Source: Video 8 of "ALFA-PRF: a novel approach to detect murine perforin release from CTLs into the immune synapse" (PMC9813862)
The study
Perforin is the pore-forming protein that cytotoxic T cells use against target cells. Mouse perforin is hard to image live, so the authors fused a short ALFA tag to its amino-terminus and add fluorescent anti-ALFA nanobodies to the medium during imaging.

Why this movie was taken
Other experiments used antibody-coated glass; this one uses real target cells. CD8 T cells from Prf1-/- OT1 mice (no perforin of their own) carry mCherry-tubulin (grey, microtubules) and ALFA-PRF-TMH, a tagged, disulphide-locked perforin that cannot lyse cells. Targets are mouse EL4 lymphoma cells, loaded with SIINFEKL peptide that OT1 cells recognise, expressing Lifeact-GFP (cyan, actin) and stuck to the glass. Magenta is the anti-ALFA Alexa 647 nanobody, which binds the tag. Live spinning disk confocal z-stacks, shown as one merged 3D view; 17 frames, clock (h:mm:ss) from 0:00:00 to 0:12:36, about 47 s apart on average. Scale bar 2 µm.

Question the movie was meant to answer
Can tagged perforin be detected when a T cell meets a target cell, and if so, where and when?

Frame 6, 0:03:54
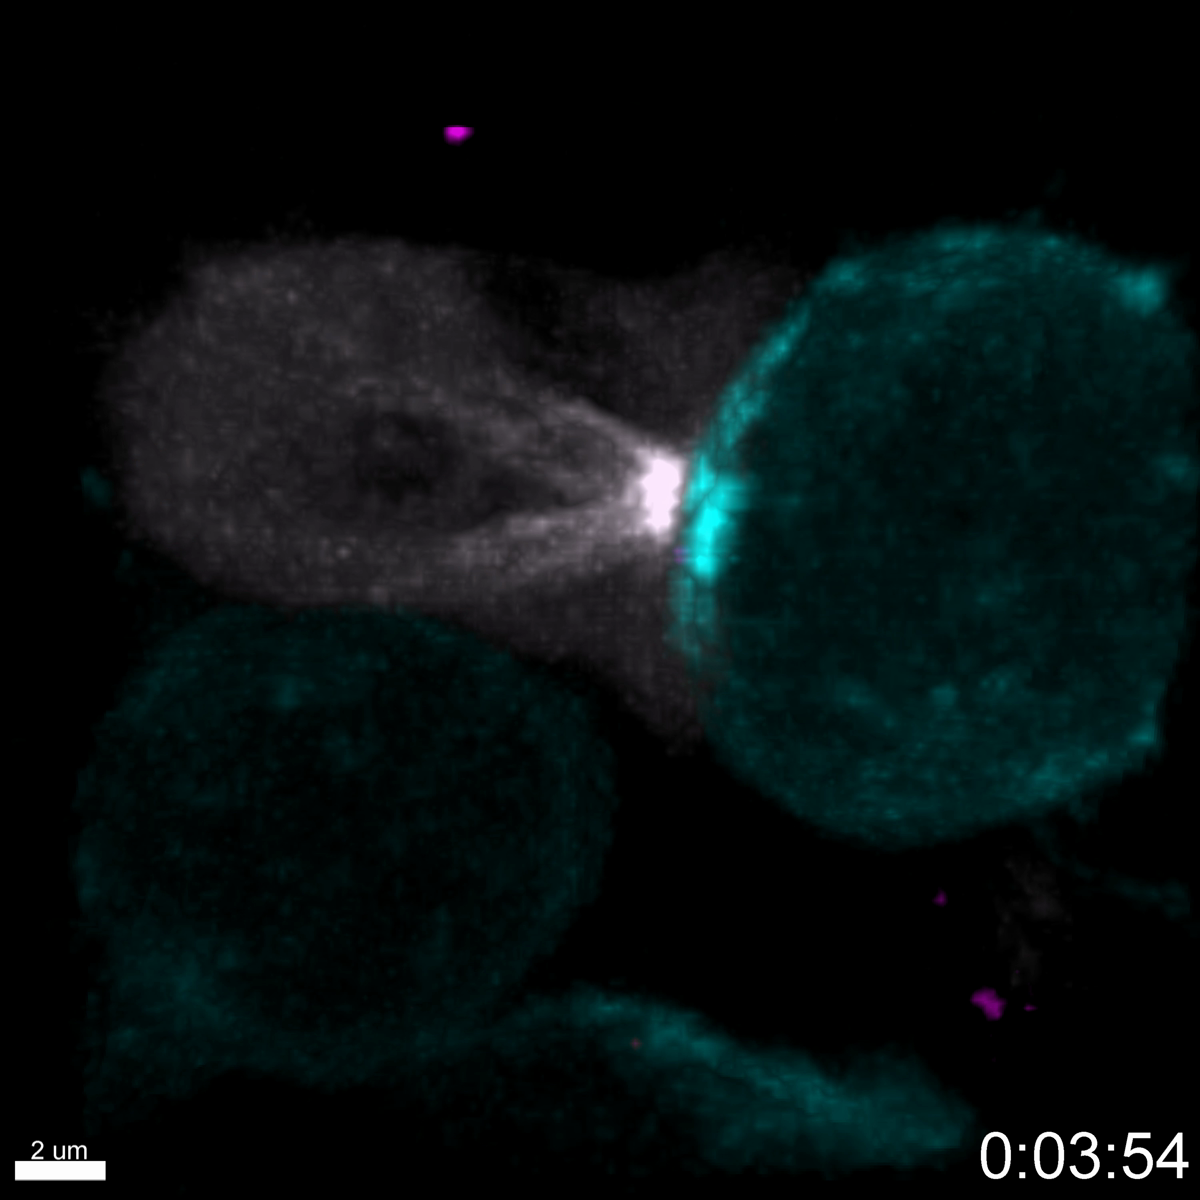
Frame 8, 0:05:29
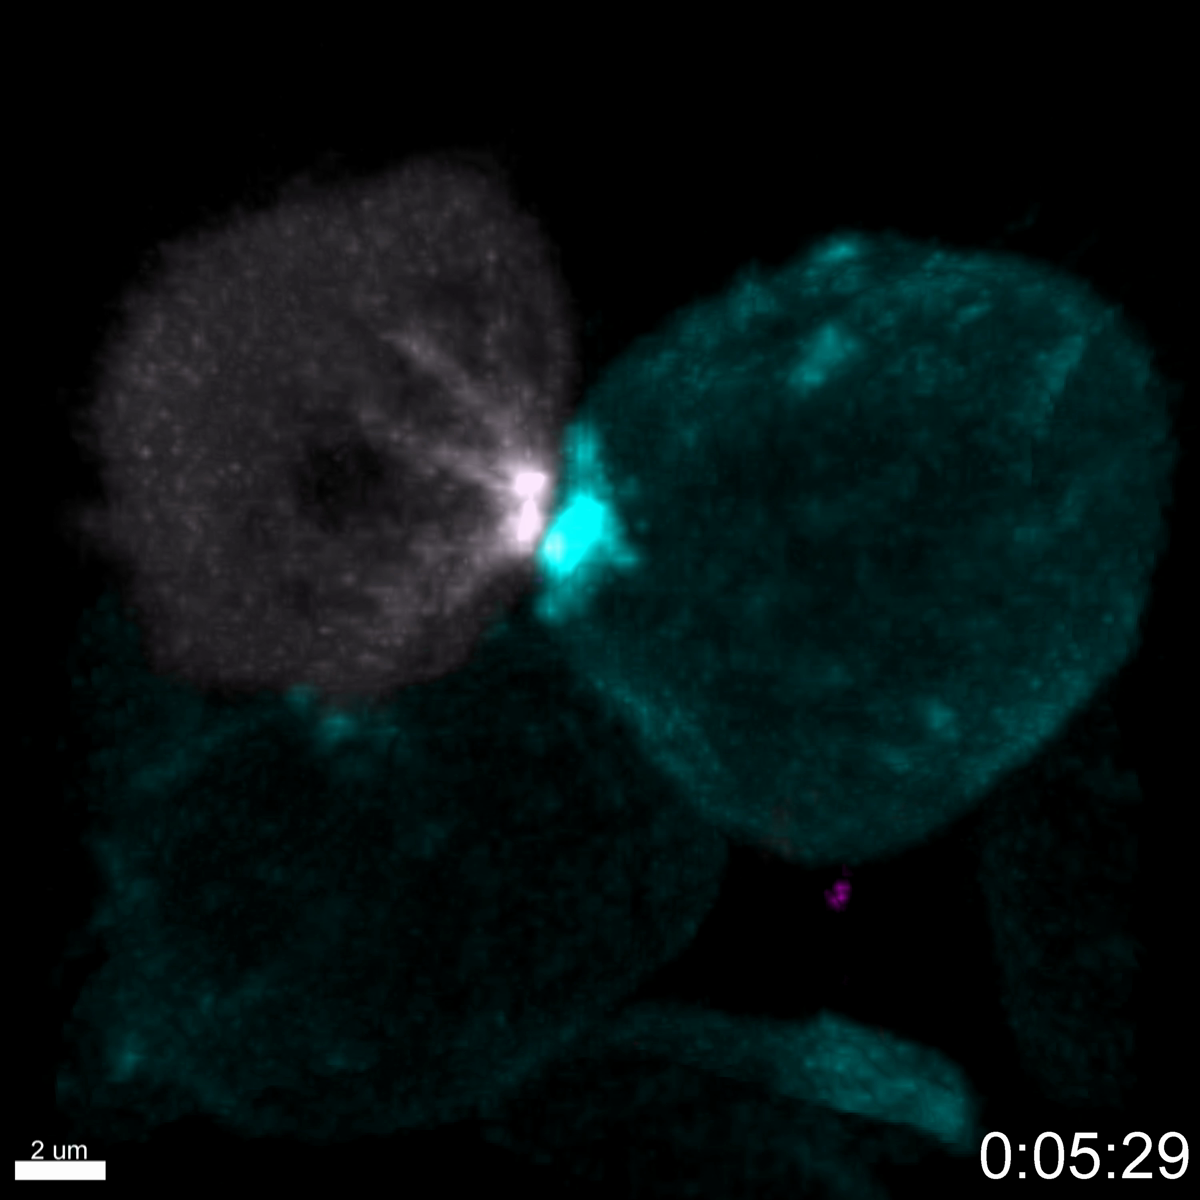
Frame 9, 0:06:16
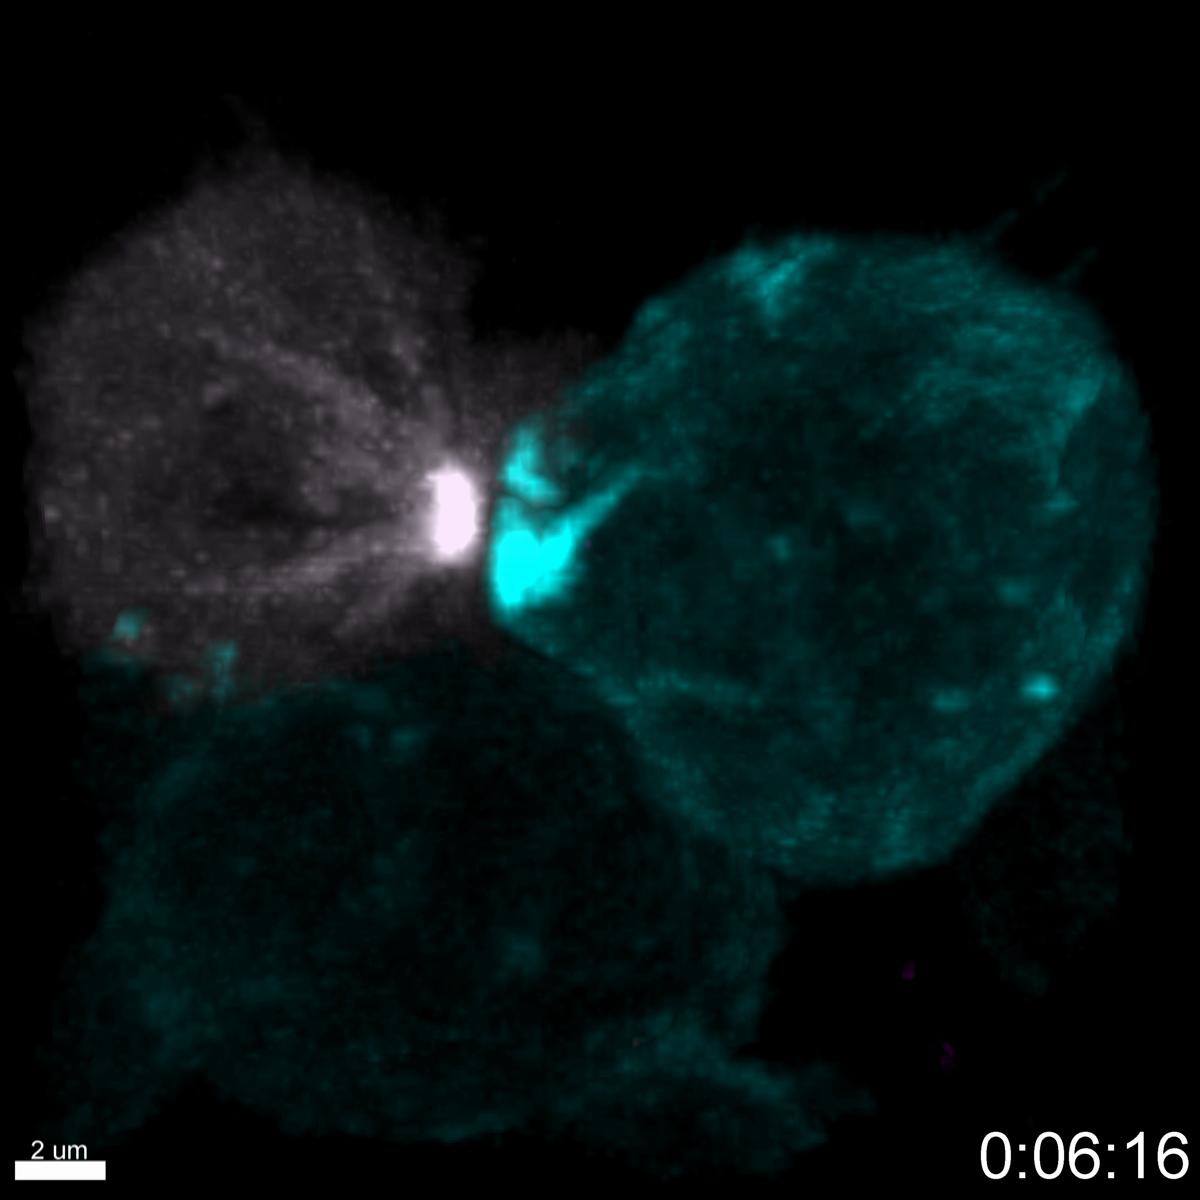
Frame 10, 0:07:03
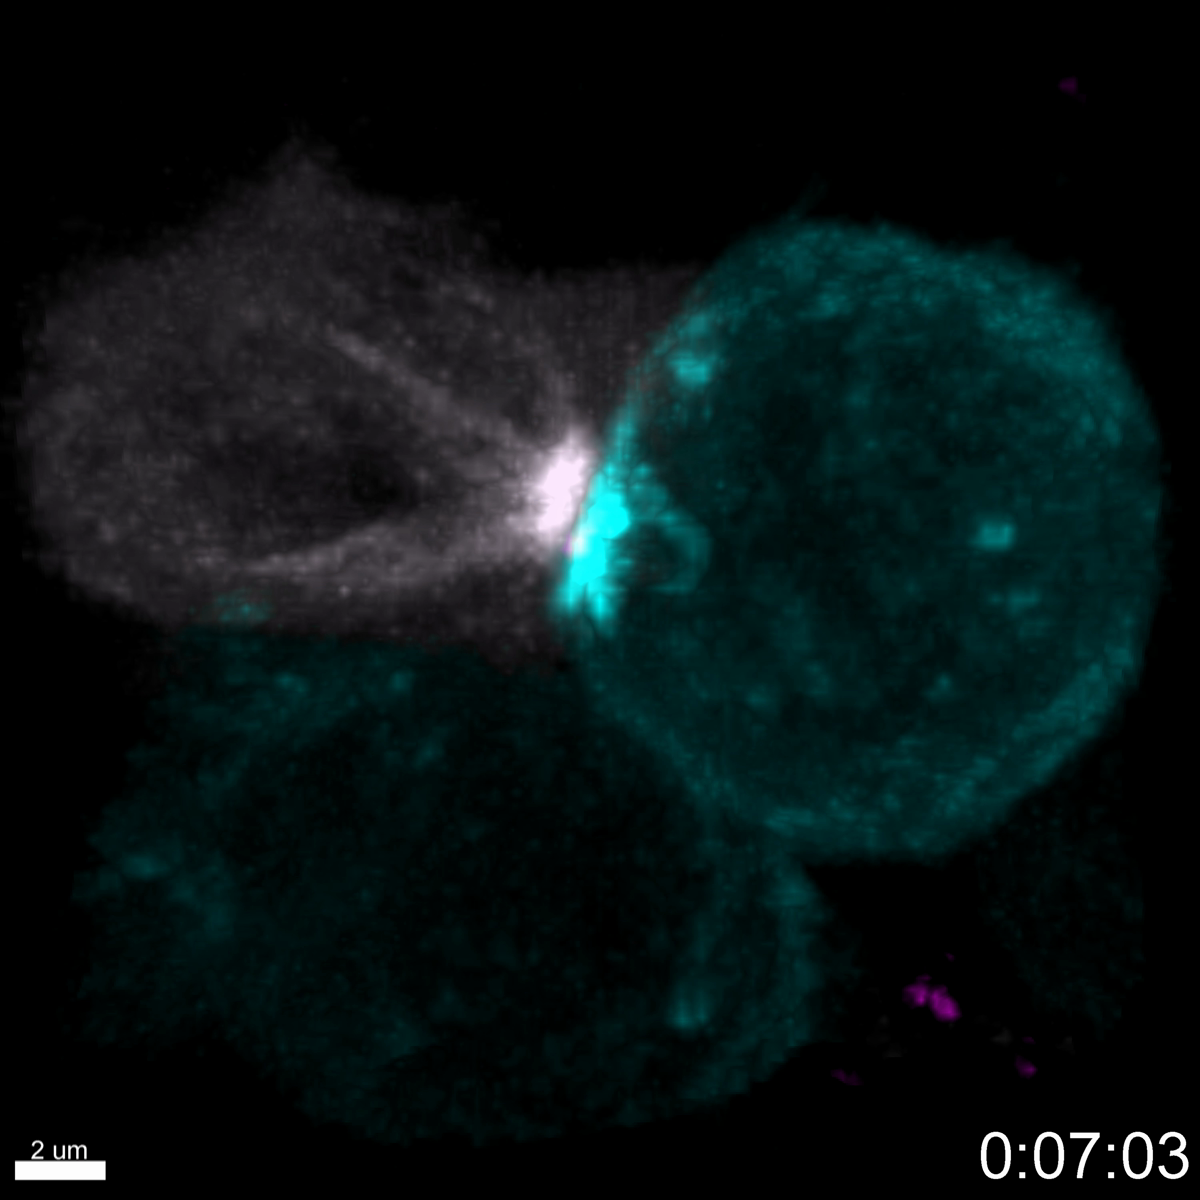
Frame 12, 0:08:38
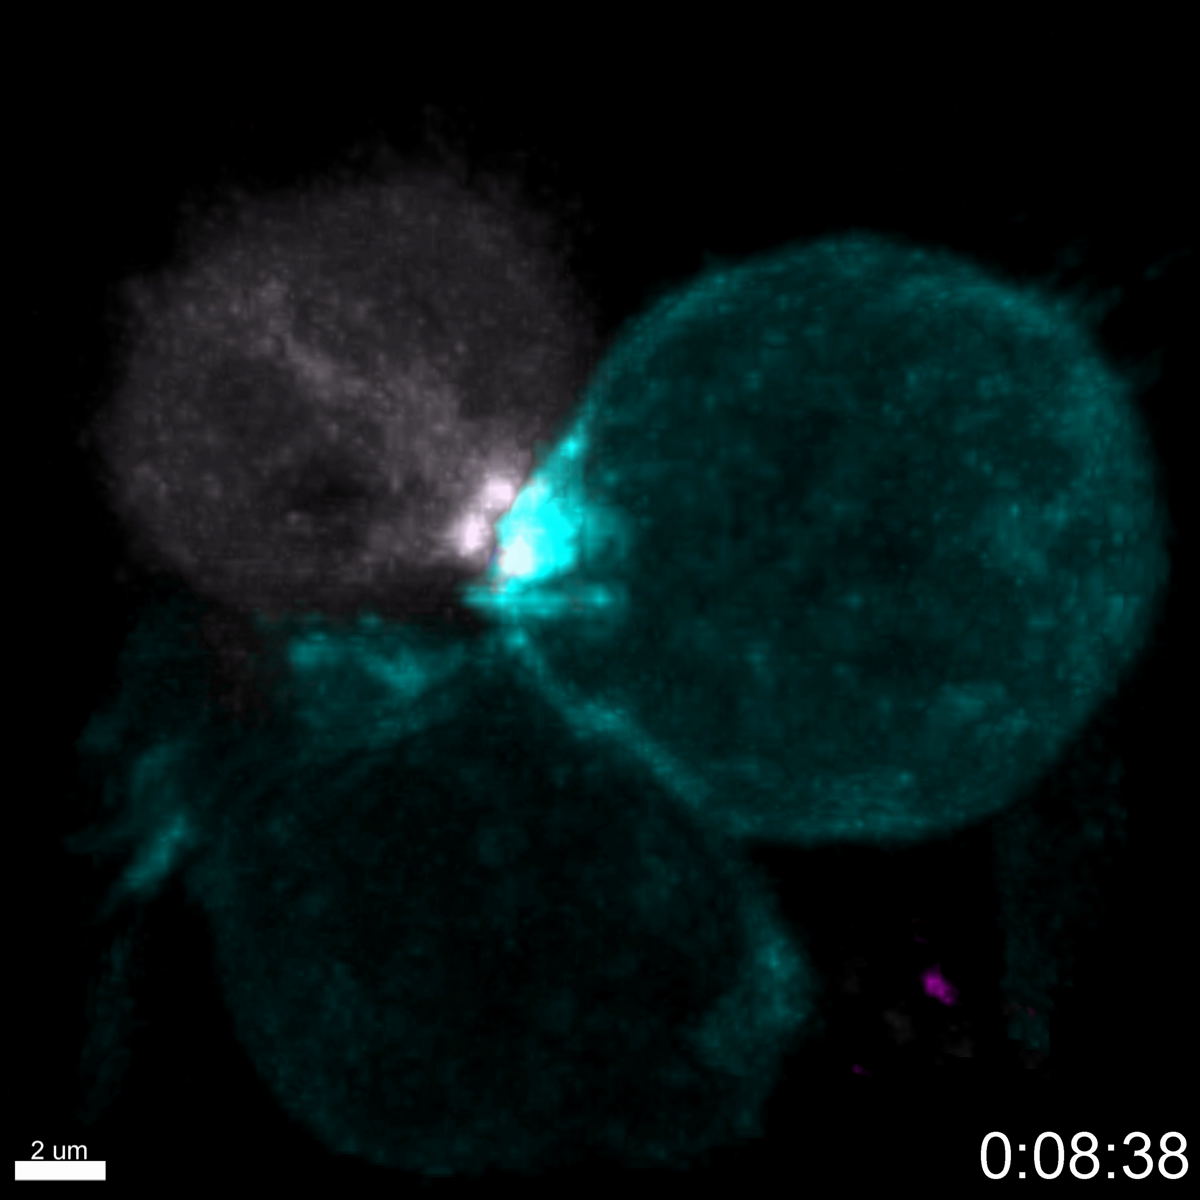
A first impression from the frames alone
Target actin seems to follow the T cell's centrosome rather than the exposed perforin. Seen: target Lifeact brightens along the contact by 0:02:20 and gathers opposite the tubulin focus by 0:03:54, before convincing nanobody signal (0:07:50). When focus and perforin band separate at 0:12:36, the large Lifeact clump sits opposite the focus while most of the band lies beside it, over a dim stretch of target cortex. Established: dense target-side actin has been described in targets resisting killer lymphocytes, and the lysis-dead perforin makes pore damage an unlikely trigger. Inference: the target may be responding to a local mechanical or adhesive input centred where the centrosome docks, so its actin would report centrosome position across two membranes. The evidence is one cell and one clear separation event; at 0:11:49 two clumps flank the axis rather than facing the focus.

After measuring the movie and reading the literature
Target actin gathers at the killing contact
In one filmed pair, a lymphoma cell gripped by a killer T cell piles up its own actin at the contact within minutes, but the pile does not follow the T cell's centrosome better than it follows the released perforin, part of which is hidden under the bright actin colour.

What could not be tested comes first: this is one synapse, in a contrast-adjusted projection; no other movie labels target actin; nothing perturbs docking, contact or perforin. Cause is therefore untested.

In this one pair, the target's own cortex responds to the T cell. Only the EL4 cells carry Lifeact-GFP, so the actin is target-side. The rim facing the T cell is clearly enriched by 0:02:20 (ratio 1.9-2.6 across 27 settings) and reaches 2.7 by 0:05:29. A rise at 0:01:33, with the tubulin focus still about 11 um away, is marginal (1.01-1.48), so I cannot claim that enrichment precedes docking. The actin condenses to a saturated clump of about 6 um2 by 0:10:14, then shrinks and splits. That half of the observation holds.

The proposed rule, actin follows centrosome and not perforin, does not hold. At 0:02:20 the centrosome is docked but the brightest target actin is 2.6 um along the contact; at 0:03:07 actin flanks a dimmer stretch facing the focus. The display also hides perforin: magenta over saturated cyan turns white, and the red plane shows separate nanobody-like spots at 0:04:42, 0:05:29, 0:07:03 and 0:08:38-0:10:14. The authors mark first perforin at 0:03:54, not 0:07:50. With these spots included, actin is nearer perforin in 6 of 11 frames: 6 of 8 early, 0 of 3 late. Across 18 settings the count runs from 4 of 9 to 7 of 11, a tie. Against this reading, magenta-only pixels favour the focus (nanobody nearer in 2 of 7) and a loose mask gives 4 of 11. White-spot identity is inference, and detecting spots by surrounding cyan favours proximity. The striking final frame is real (0.29 um from focus, 1.50 um from the band), but it is one event.

The best-supported account (inference, about 60%) is contact-induced target actin gathering in the same small zone where the centrosome docks and granules are released. Degranulation beside the centrosome is established in OT-I/EL4 pairs, so closeness to both is expected. Contact centre itself predicts position poorly (0.98 um), which counts against it or against my estimate of the centre. Centrosome reporting (15%) and a response to release (12%) remain open.

Fig 5A shows the enrichment, unremarked in the passages read. Target actin accumulation is known in NK conjugates, where it goes with failed polarisation, and in dendritic cells meeting OT-I cells. What is left is one CTL-EL4 case with docking and release. Unmerged stacks of the authors' other synapses would test it.

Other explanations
1) Actin reports centrosome position across two membranes: about 15%. For: frame 17 (1 clear separation event), frames 15-17 focus nearer in 3 of 3, magenta-only mask, enrichment and docking in the same interval. Against: frames 4-5 mismatch, 1.2-1.4 um offset in frames 7 and 11, tie over all frames; frame 16 agreement is only the mean of two flanking clumps.
2) Actin responds to granule release (perforin or co-released cargo): about 12%. For: frames 7-8 and 10-11 clump within 0.28-0.71 um in 2D of the nanobody spots (4 of 4 measurable); first release dated 0:03:54 as actin condenses. Against: enrichment by 0:02:20 precedes any detected nanobody; 0 of 3 late frames; perforin lysis-dead. White-spot detection uses surrounding cyan, so proximity is partly built in.
3) Projection and display as the sole source of the clump: about 5%, because the authors' separate Lifeact panels show it. Display does explain the apparent actin-to-perforin delay.
4) Other or mixed causes (adhesion force, membrane ruffling, pMHC signalling): remaining 8%.

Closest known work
Nearest: PMC12358872 (opened, excerpts): NK cells with MDA-MB-231; target F-actin gathers shortly after contact, and goes with reduced MTOC/granule polarisation. Same: fast target-side actin at the synapse. Different: here a CTL on EL4, with centrosome docked and perforin released.
PMC8366227 (opened, excerpts): review; dendritic-cell F-actin polarises towards OT-I CD8 T cells. Same T cells, other partner.
PMC8181408 (opened, excerpts): NK contact-induced actin accumulation in CLL targets.
PMC6563383, PMC10585106 (opened, excerpts): reviews; 'evasion synapse', trigger unresolved.
PMC11458426 (opened, excerpts): suggests testing perforin-dependent calcium as the trigger.
PMC4448150 (opened, excerpts): OT-I with EL4; CTL actin only; degranulation beside the centrosome.
PMC4312978 (opened, excerpts): centrosome docks at synapse centre.
PMC4785227 (abstract opening only): melanoma lysosome burst at CTL synapse.
Left as new: one CTL-EL4 example with docked centrosome and released lysis-dead perforin, and target actin compared with both positions. Not found in my 10 searches of open papers.

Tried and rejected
Magenta-only mask: misses nanobody over saturated cyan, but its result favours the focus and is reported. Loose white mask: leaks into the interface in frames 6 and 10. 18-setting threshold sweep: tie. Rim-ratio sweep: frame 3 rise marginal, so my earlier claim that enrichment clearly precedes docking is withdrawn. Polar alignment dropped after frame 8 (pear-shaped target). Contact midpoint: noisy. Lower EL4 cell as contact-without-docking control: not measured, overlaps in projection. Spearman tests: 12 and 7 serial frames, underpowered. Movie 9: no target actin label.

